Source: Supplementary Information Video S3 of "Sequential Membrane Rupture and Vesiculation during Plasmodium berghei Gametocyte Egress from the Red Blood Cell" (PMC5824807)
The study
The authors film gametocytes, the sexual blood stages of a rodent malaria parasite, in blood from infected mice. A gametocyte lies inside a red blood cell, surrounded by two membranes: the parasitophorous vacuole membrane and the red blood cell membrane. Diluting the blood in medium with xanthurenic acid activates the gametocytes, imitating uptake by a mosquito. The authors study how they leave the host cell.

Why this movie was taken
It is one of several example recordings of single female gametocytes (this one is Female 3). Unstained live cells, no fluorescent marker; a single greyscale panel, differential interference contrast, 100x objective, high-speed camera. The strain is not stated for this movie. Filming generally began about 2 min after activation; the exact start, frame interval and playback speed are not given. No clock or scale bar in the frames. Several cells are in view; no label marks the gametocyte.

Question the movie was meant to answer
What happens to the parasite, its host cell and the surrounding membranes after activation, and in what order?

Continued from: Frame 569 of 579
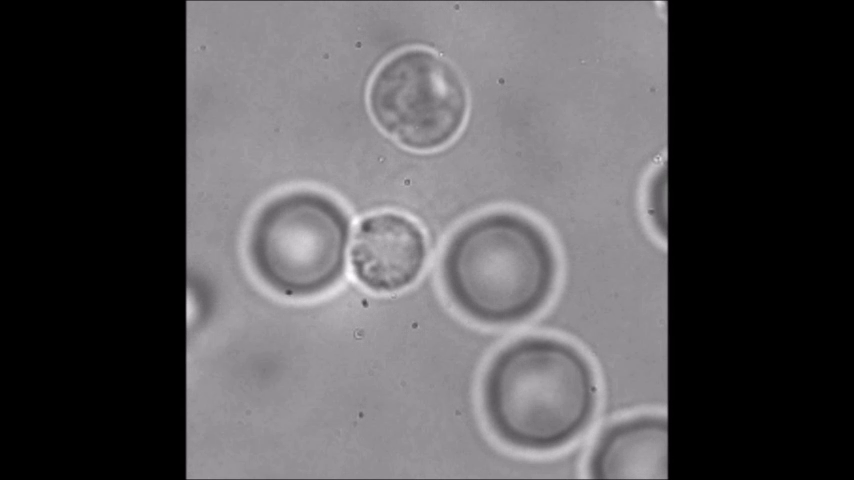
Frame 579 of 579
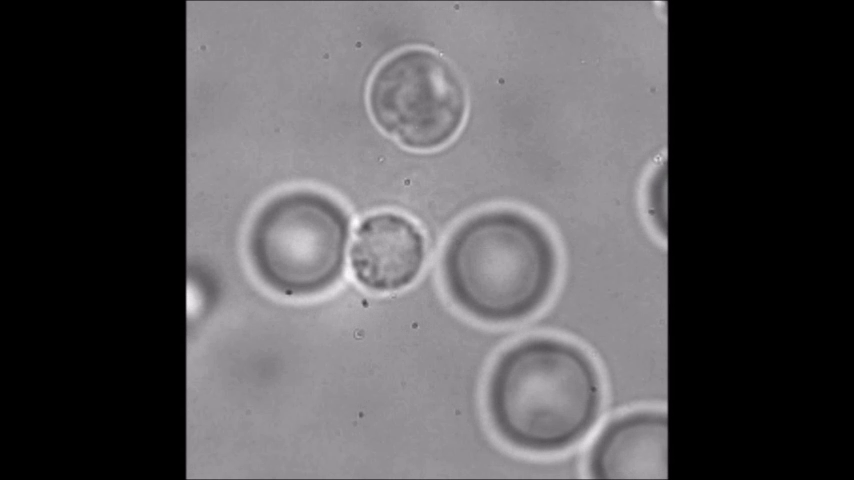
The female ends the recording at rest, round, unchanged in size and still pressed against the flattened side of its neighbouring red cell. The small rounded membrane outlines beside it persist to the end, so its former host is now represented by a few faint vesicle-like remnants in place of an enclosing ghost. That is strong support for egress, although a fine tether or a close-fitting membrane could still escape detection.

The parasite's coarse grains remain on the contact side, with the smoother centre opposite largely unchanged over these few frames. This could reflect organelles held near the contact or the parasite's orientation, and it gives no evidence of lasting pigment sorting.

The movie therefore shows a membrane pocket beside the parasite, a host ghost that expands, release of the compact parasite, and collapse and apparent vesiculation of the membrane. It does not show which membrane opened first.

The isolated cell remains unchanged in kind, and the red cells only drift slightly while keeping their contrast, so there is no general lysis.

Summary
Known biology: xanthurenic acid triggers cGMP and calcium signalling in the female gametocyte (PMC7145802). Egress vesicles then discharge, and the vacuole and host membranes must both open before fertilisation. No clock is shown, so times are frame numbers.

The granular cell, very probably the female, is compact and round from the start and has no dark host cytoplasm. A small dark, grain-free pocket sits at its free edge from about frame 8, is briefly paler near 67, is densest around 205–275 and fades by about 390; it is never lost in between. Faint outlines on both sides of it expand from about 400 to 460 into a nearly empty dome about nine-tenths as wide as a red cell, probably the host ghost. The parasite then moves out, fastest around 469–477, ending about a third of its diameter from its frame 419 position by about 491. The dome contracts from about 470, collapses by 517, and from about 529 is replaced by small rounded outlines that last to the end. The parasite drifts back slightly but stays round and intact, its grains still moving.

The isolated cell's cleft opens and closes without egress, as in a folded cell rocking. Neighbouring red cells do not lyse. The female's identity rests on its grains, its behaviour and its likeness to females in the authors' companion recordings; no marker labels it.

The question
The movie answers the question in part. The visible order is a round parasite with a membrane pocket (about 8–390), expansion of an emptied host membrane (about 400–460), exit of the parasite (about 460–491), collapse of the membrane overlapping with and following exit (about 470–517), and apparent vesiculation of the remains (529–579). Haemoglobin loss seems to precede separation, but the loss itself is not seen and may predate filming. The vacuole membrane is not resolved from the host membrane. The early pocket may contain vacuole material, which would fit the inside-out order reported elsewhere (PMC7522308), but the movie does not show which membrane opened first. No pore or torn edge is visible, and a remaining fine tether cannot be excluded.

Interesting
First, the dark pocket stays at one fixed edge for several hundred frames, and the dome later spreads from that same side. It could be a weak site in the host membrane where vacuole or host material collects before the membrane gives way. In a companion recording of another female, a dark crescent also bulges out at one edge before separation. Confidence is moderate for the fixed site, low for its contents. Labelling the vacuole membrane and the host surface (anti-TER-119) in different colours would decide.

Second, the parasite leaves in a short burst as the ghost contracts, after a slow expansion, while its neighbours barely shift. Elastic recoil of the host membrane could push out a female that lacks a flagellum; alternatively the ghost shrinks because the parasite has left. The coincidence is measured, the cause a guess. Tracking labelled membrane and parasite together while altering host-membrane tension osmotically would test it.

Third, the collapsed ghost is followed by about three rounded outlines, each up to a third of the parasite's diameter. They persist and are absent from empty areas of the field, so vesiculation is likely, but folds of one membrane remain possible. Confidence is moderate. Host and vacuole membrane labels in a confocal stack would show whether they are closed vesicles and where they come from.

